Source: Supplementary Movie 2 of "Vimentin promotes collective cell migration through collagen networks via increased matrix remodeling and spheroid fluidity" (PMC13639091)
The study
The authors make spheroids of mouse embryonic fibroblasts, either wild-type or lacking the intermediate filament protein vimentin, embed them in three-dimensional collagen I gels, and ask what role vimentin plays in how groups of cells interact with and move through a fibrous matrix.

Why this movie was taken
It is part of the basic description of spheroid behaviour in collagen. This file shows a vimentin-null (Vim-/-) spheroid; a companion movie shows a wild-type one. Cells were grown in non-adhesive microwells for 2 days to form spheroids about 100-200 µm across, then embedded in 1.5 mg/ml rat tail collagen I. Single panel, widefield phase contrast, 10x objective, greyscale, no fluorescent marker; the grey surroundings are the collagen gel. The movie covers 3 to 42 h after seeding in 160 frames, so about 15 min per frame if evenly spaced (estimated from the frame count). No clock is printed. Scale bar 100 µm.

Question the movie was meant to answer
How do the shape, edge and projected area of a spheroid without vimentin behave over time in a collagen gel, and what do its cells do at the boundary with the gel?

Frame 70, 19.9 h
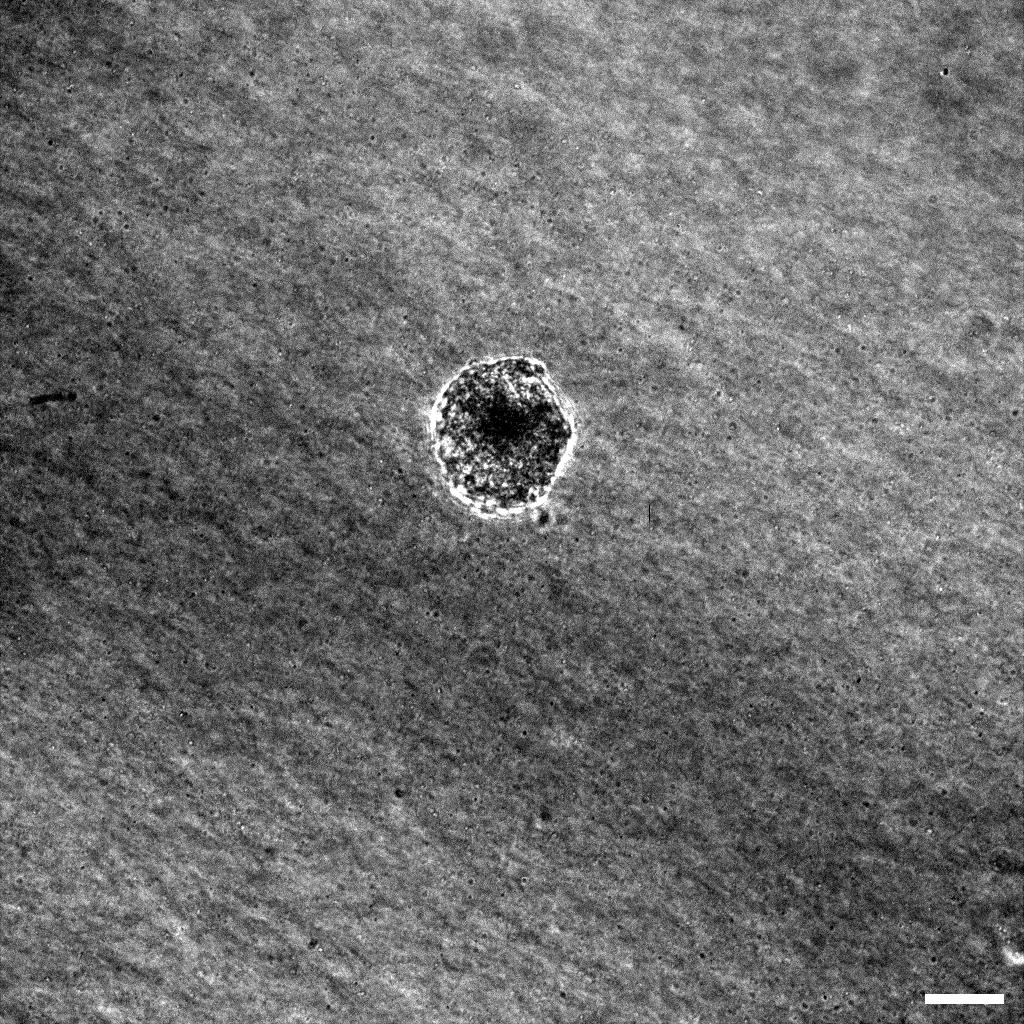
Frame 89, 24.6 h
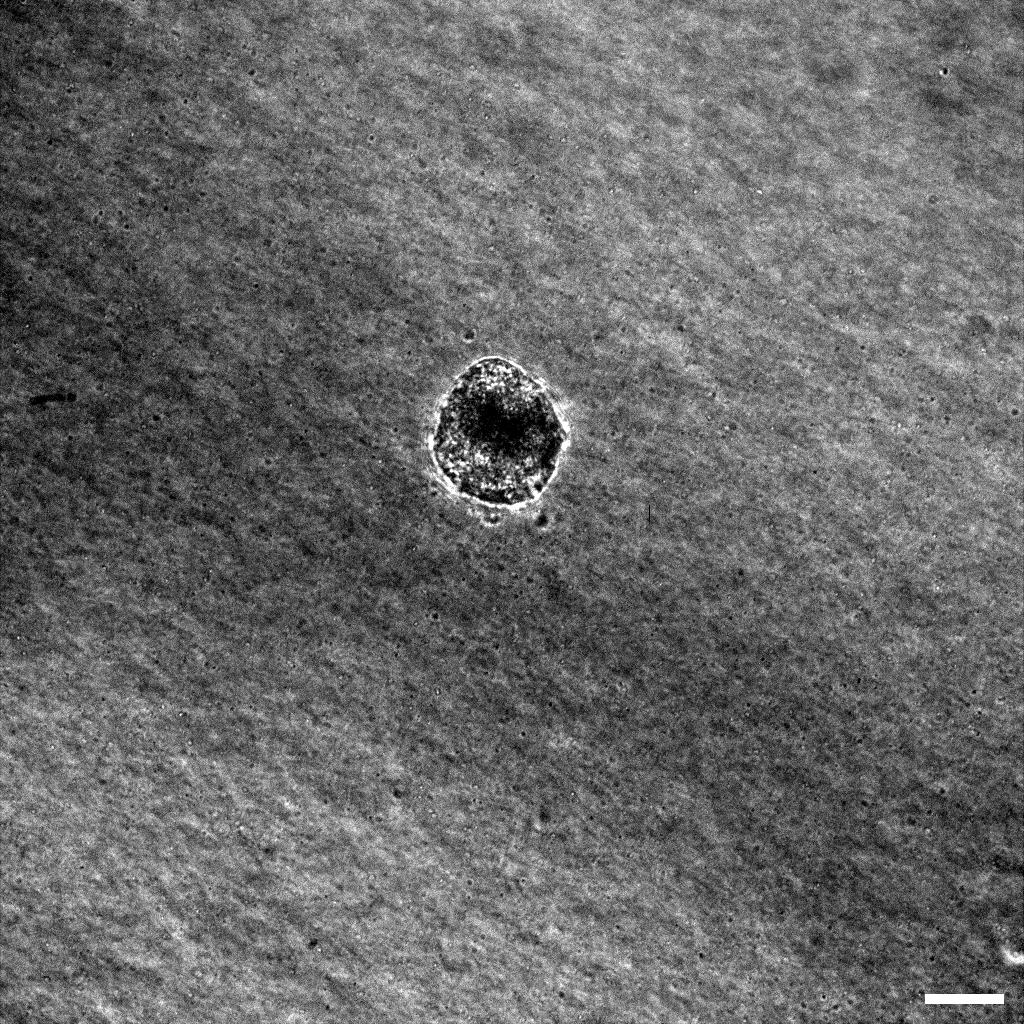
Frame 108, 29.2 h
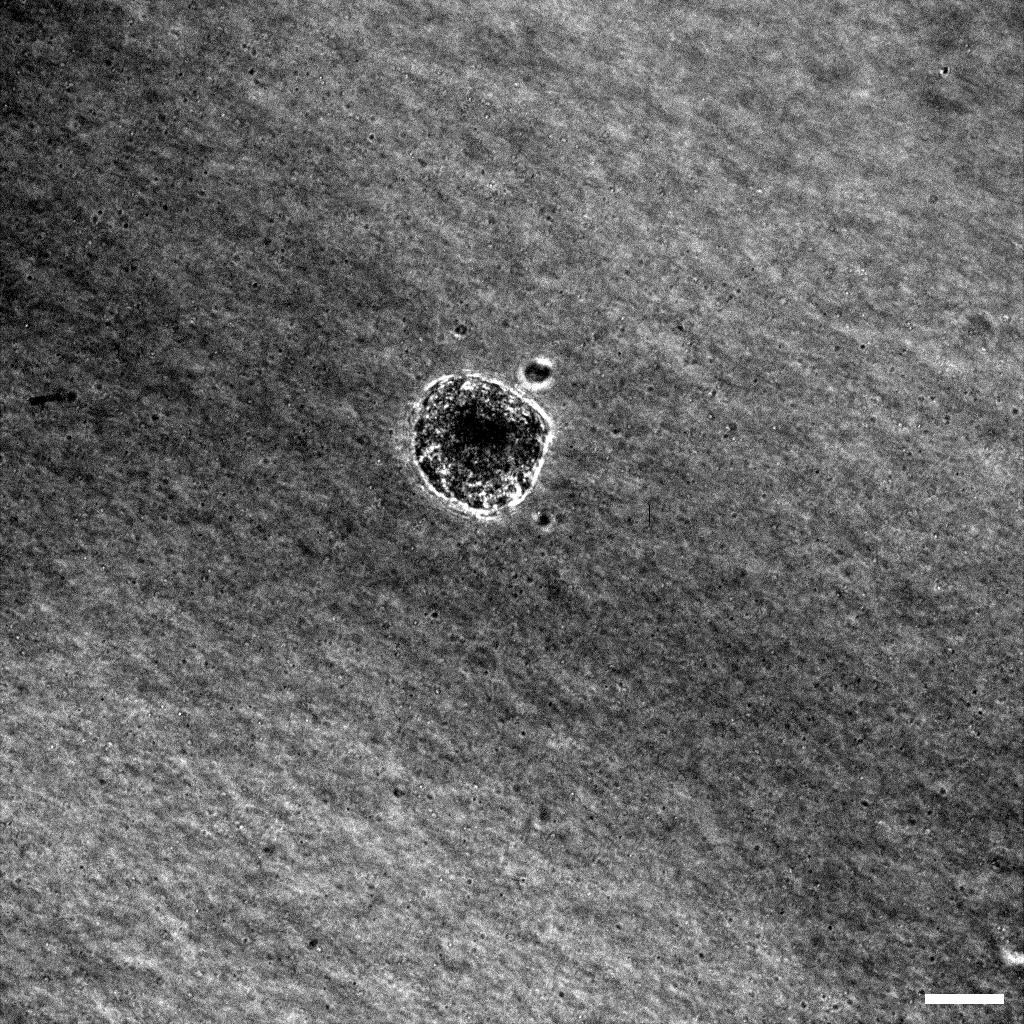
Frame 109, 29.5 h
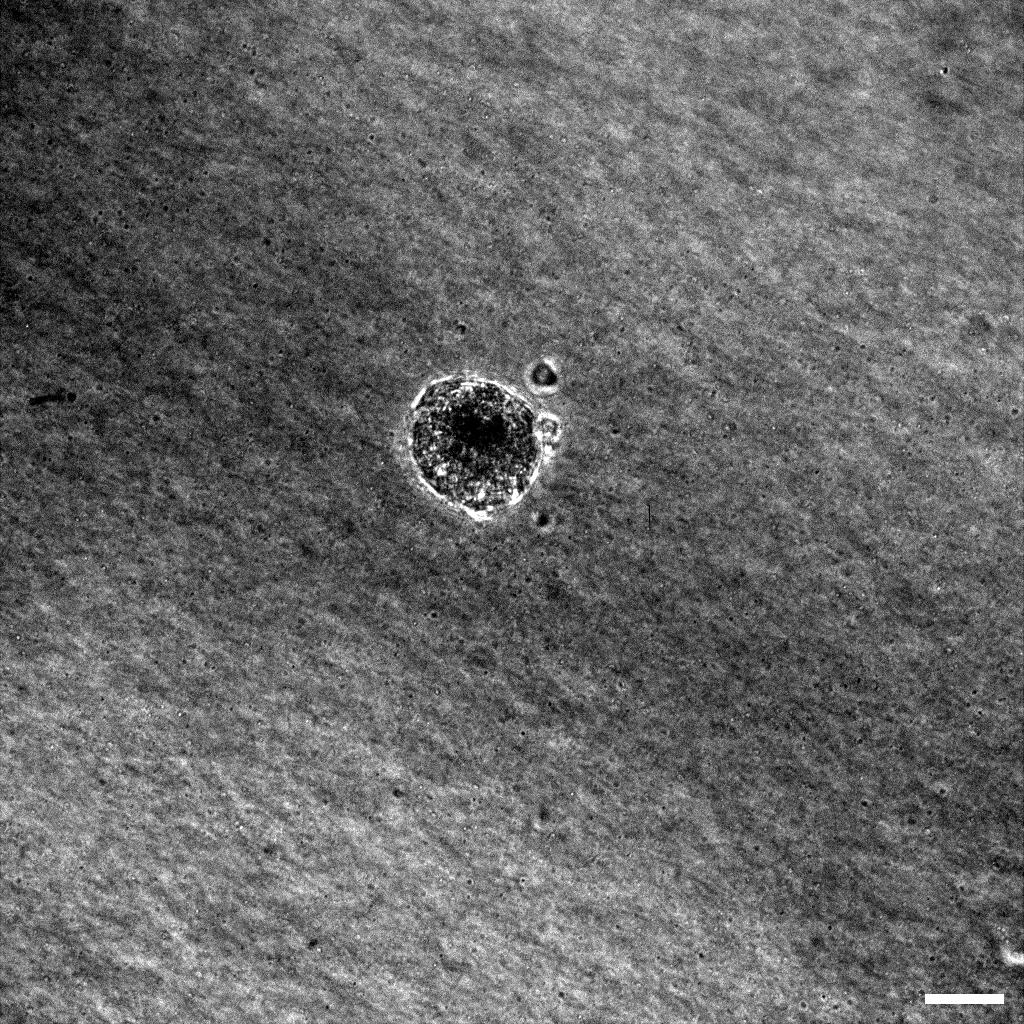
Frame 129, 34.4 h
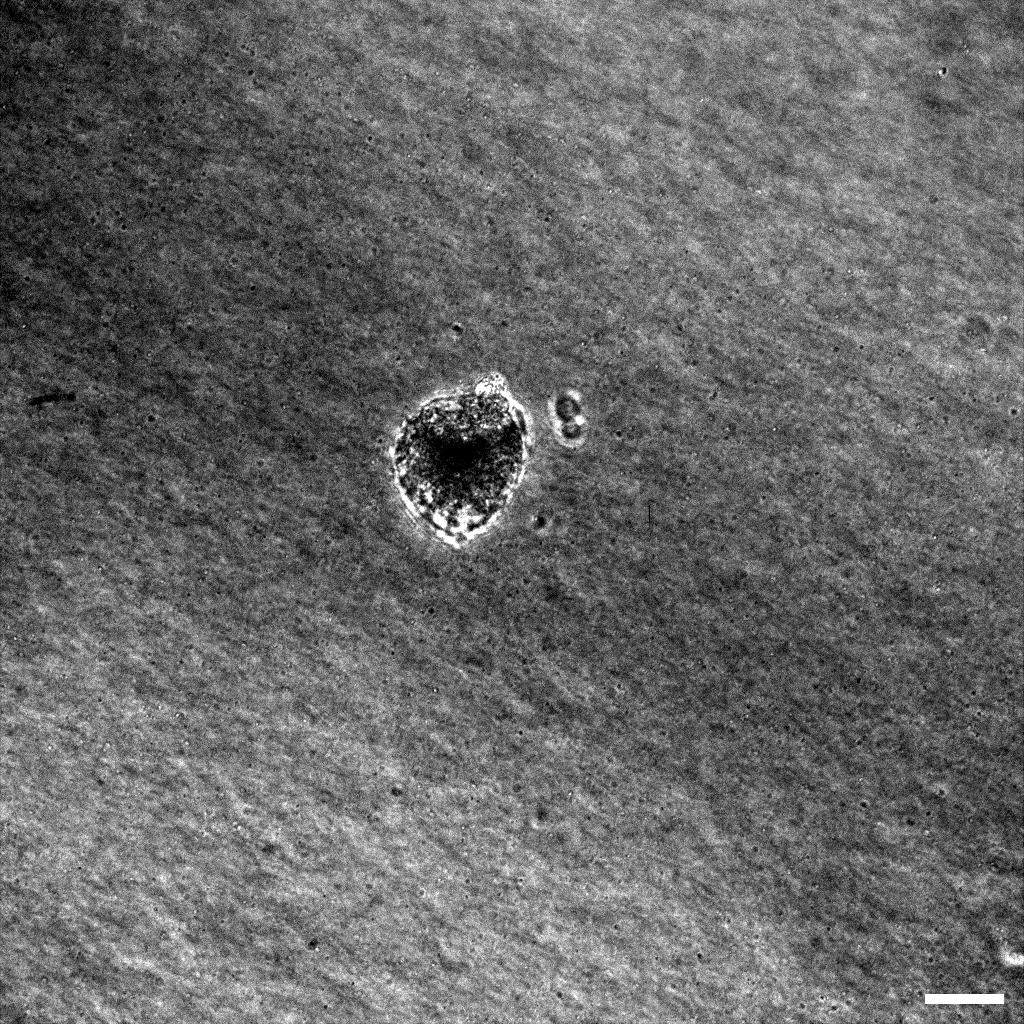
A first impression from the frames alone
The whole spheroid travels about 70-80 µm as a rounded mass while the gel moves only a few µm. The frames show the spheroid's centre drifting away from the side where cells detach. The dark body near its rim and a small particle at the opposite pole stay almost in place, and the outline remains round with no leading strand. The notes put net displacement of nearby gel at only 8-10 µm. Collagen at 1.5 mg/ml has pores far smaller than a spheroid, so a body this size should push, tear or degrade gel ahead of it, and none of these is visible. I infer either collective amoeboid-like displacement that needs little adhesion, or a spheroid lying in a fluid pocket or at the gel-glass interface. The second option would also explain the lack of invasion and the weak matrix coupling, so it must be excluded before non-invasion is attributed to vimentin loss.

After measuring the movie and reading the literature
One vimentin-null spheroid shifts, mostly over old ground
In one movie, a ball of fibroblasts lacking vimentin moves about 65-70 µm through its surroundings as a rounded mass while the nearby collagen hardly moves, but it ends mostly on ground it had already covered, and the cause is untested.

What could not be tested comes first: there is no z information, no perturbation, and no second vimentin-null spheroid followed beyond 24 h. The one test for a gap behind the spheroid was inconclusive.

In this one spheroid the displacement is real. From frame 70 to 160 its centre moves 74 µm in the image and 68-69 µm relative to gel, while far gel moves about 6 µm. All edges shift, so it is translation. A fixed camera defect rules out software stabilisation.

The first reader's picture of 70-80 µm of travel through gel needs narrowing. The motion is episodic: 54 µm falls in frames 90-120, about 25-32 h. Net displacement over the whole movie is 35-37 µm, because the spheroid first went the other way. The last outline lies 86% on ground covered by frame 90, with at most 26-30 µm of new ground. That overlap partly follows from the small net displacement and does not prove a cavity, but it removes most of the need to plough through fresh collagen.

A spheroid loose from the start is unlikely: nearby gel is drawn inward by about 12 µm by 24 h, which agrees with the paper's own 24 h bead map. In earlier moves the gel ahead comes back towards the spheroid, as in pulling; during the 54 µm slide it moves forward 2.7 µm and gel on all sides moves slightly outward.

My reading is a transient loosening followed by a slip. Against it, the recoil is only 2.5 µm, or 1.7 µm after subtracting the far ring; pulling had already slowed by frame 52; inward movement returns in frames 120-140 while the spheroid still moves; and it moved 23 µm in frames 41-70 without release. Forward movement of gel ahead also fits pushing. The cause is therefore inferred, at about 45%.

Nothing here ties the shift to vimentin. The other vimentin-null movie does not repeat it (0 of 1; 12 µm in 24 h), and both wild-type movies shift, by about 44 and up to 37 µm.

The paper does not mention it in what I read; main figures were not available as images, including Fig. 1B. Nine literature searches found no match, but only the source paper was opened, so this is weak evidence of novelty. The practical value is a caution: gel coupling after 24 h should be checked before weak invasion is read as weak motility.

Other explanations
1. Traction-driven shift with uneven pulling and failure of anchors on one side, about 25%. For: gel on the right is drawn in during frames 70-90 and recoils afterwards; earlier and later moves look like pulling. Against: recoil of about 2 µm is far smaller than the 54 µm slide.
2. Active collective amoeboid movement through gel, about 12%. For: rounded outline, transient blebs, no strands, gel ahead pushed forward 2.7 µm, 26-30 µm of new ground. Against: reversing path, net 35-37 µm, mostly old ground.
3. z-motion, sinking or tilt seen in projection, about 10%: cannot be tested in widefield.
4. Spheroid loose in a fluid pocket or at a gel surface from the start, about 6%. Against: gel drawn inward by over 10 µm. A partial pocket remains possible.
5. Stage drift, registration or whole-gel motion, about 2%. Against: fixed camera defect, gel moves about 6 µm.

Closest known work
Nearest paper opened: PMC13639091 (source). Same movie and same inward pull by Vim-/- spheroids; left as new is the whole-spheroid displacement after 24 h and its mismatch with gel motion. It is the only paper opened; its preprint PMC11212918 was not available.
Seen only as search results, not opened: PMC8887745 (spheroid invasion in oriented collagen; direction of invasion), PMC10875056 (MCF7 spheroids in collagen versus agarose; adhesion and growth), PMC6853323 (single MDA-MB-231 cells rounded in soft collagen).
Recalled, not found by checks: collective amoeboid migration of clusters in non-adhesive confinement, and 'running spheroids' on surfaces. These are leads only, and they make real novelty of whole-aggregate movement doubtful.

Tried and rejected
Drift or registration (rejected). Left-hand dark mark as a gel landmark: it lies at the same place in Movies 1 and 2, so it is probably optical and was not used. Texture persistence as a test for a gap: vacated zone 0.67 versus 0.80 in never-occupied gel; texture strength was about equal by frames 145-156; beside moving edges and averaged in depth, hence inconclusive. Wild-type segmentation centroid: contaminated by strands, so the dark core was used. Movie 1's inward gel flow (about 64 µm, nearly equal at all radii) serves only as a sign check. My earlier wording that pulling 'stops' was dropped: the pull levels off, recoils slightly and partly returns.

